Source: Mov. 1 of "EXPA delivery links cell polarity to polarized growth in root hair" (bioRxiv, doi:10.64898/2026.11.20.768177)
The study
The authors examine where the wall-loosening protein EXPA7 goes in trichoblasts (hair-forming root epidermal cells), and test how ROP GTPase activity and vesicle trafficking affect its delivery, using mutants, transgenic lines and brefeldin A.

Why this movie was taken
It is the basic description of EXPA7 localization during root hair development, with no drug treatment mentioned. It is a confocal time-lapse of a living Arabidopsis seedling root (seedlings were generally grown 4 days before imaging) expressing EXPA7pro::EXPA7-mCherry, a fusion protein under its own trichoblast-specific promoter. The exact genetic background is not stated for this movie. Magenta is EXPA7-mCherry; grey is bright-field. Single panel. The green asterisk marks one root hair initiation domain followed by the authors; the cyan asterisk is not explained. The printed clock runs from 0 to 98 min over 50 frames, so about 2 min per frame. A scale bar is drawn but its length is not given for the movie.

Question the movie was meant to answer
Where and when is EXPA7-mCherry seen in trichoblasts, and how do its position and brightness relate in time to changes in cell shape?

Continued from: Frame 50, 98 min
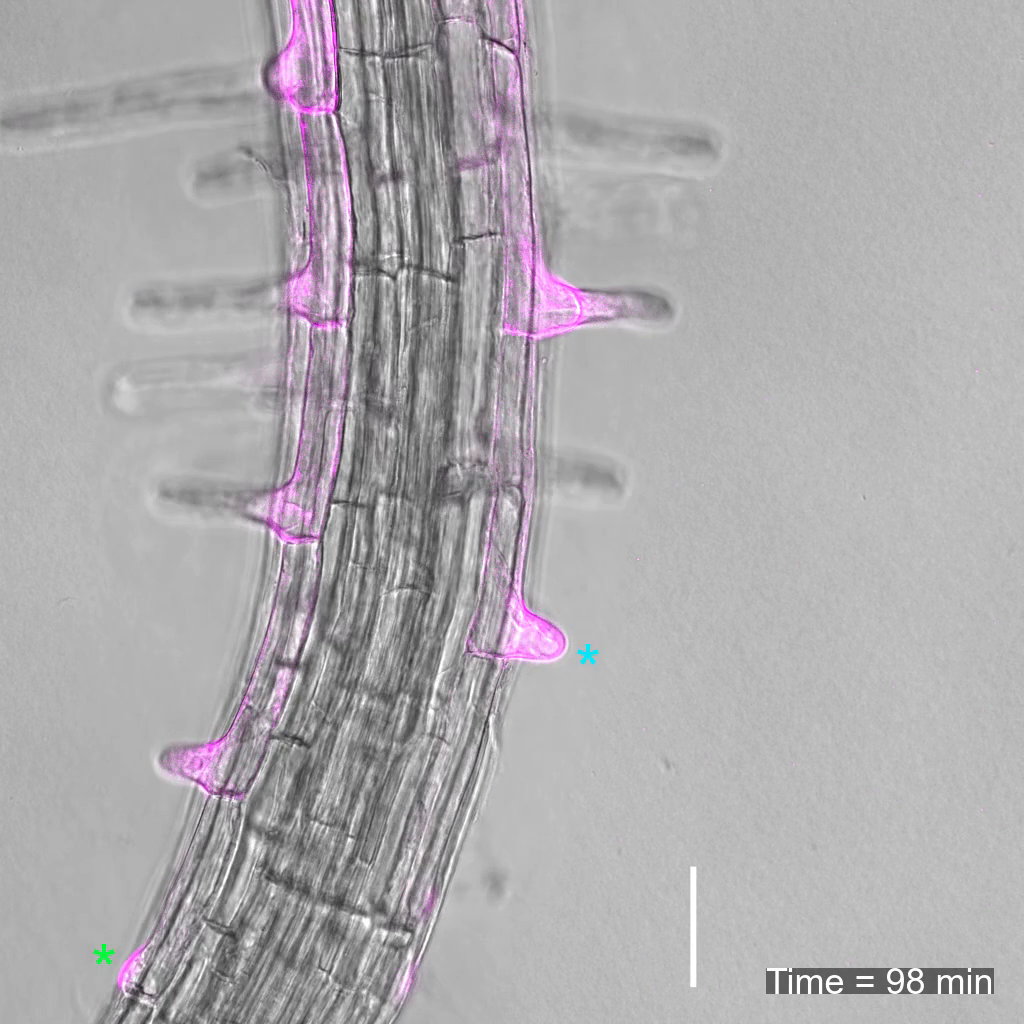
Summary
Each trichoblast followed in focus carries EXPA7 on the outer face near its rootward end, that face bulges, and in the older ones a narrow hair then grows from the bulge. The local wall loosening that would let turgor push the wall out is known from other work on expansins, not measured here. The green-marked cell was flat with no clear EXPA7-mCherry until about 50 min, had a faint patch by 56 min and a crescent by 70 min, began to move outward at about 70–76 min, and was clearly swollen at 98 min. The cyan-marked cell already carried EXPA7 at 0 min, began to curve outward clearly only by about 28 min, and was a blunt, EXPA7-covered hair at 98 min. The cell shootward of the green-marked one went from crescent to dome by 28–56 min and to a tapered hair by 98 min. In the leading hair, a narrow tip left the dome at 24–28 min, and EXPA7 stayed strong at the dome's base and shoulders. Two trichoblasts on the opposite flank gained local patches from about 70 min.

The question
EXPA7-mCherry first appears as a patch on the outer face at the future hair site, while that face still looks flat. It strengthens before and during bulging and covers the dome. It then spreads to the cell sides and stays at the base as the hair grows. The movie answers location and visible order clearly, but timing only partly. One cell shows the whole onset (56, 70, 84 and 98 min), with a lead of roughly 20 min, and the cyan-marked cell supports the order (0 and 28 min). EXPA7 looks weaker at the tips of the leading hair (28–98 min) and its younger follower (84–98 min), but both tips go out of focus as they dim. The cyan-marked apex, which stays in focus, keeps its EXPA7. Whether EXPA7 is lost from the apex in tip growth is therefore not settled. Detection limits blur the onset, the brightest areas are close to display saturation, and causation is untested.

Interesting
1. EXPA7 later outlines the sides of trichoblasts, most clearly in the cyan-marked cell by 98 min. Secretion may become less polar, or protein may spread from the patch. The change is fairly certain, its source is not. FRAP with plasmolysis, or a photoconvertible fusion, would separate new delivery from spread and wall from membrane.

2. An EXPA7 arc stays in place where the leading hair joins its dome (28–98 min). Because it runs right across the hair's mouth, it is probably dome wall lying beside a tilted hair, and it shows that the fusion protein persists in wall or membrane that has stopped advancing. Persistence is fairly certain, the geometry is not. Z-stacks and pulse-labelled fusion protein would test both, and would show whether the growing apex really lacks EXPA7.

3. The green-marked cell lengthens by about half over the movie without clear slowing, even while EXPA7 arrives and bulging starts. Its older neighbour slows from about 5–6% per 14 min to almost nothing as its hair emerges. Axial and hair growth may therefore overlap briefly before a handover. Confidence is low with two cells. Tracking end walls and EXPA7 in many cells, with and without ROP mutants, would test it.

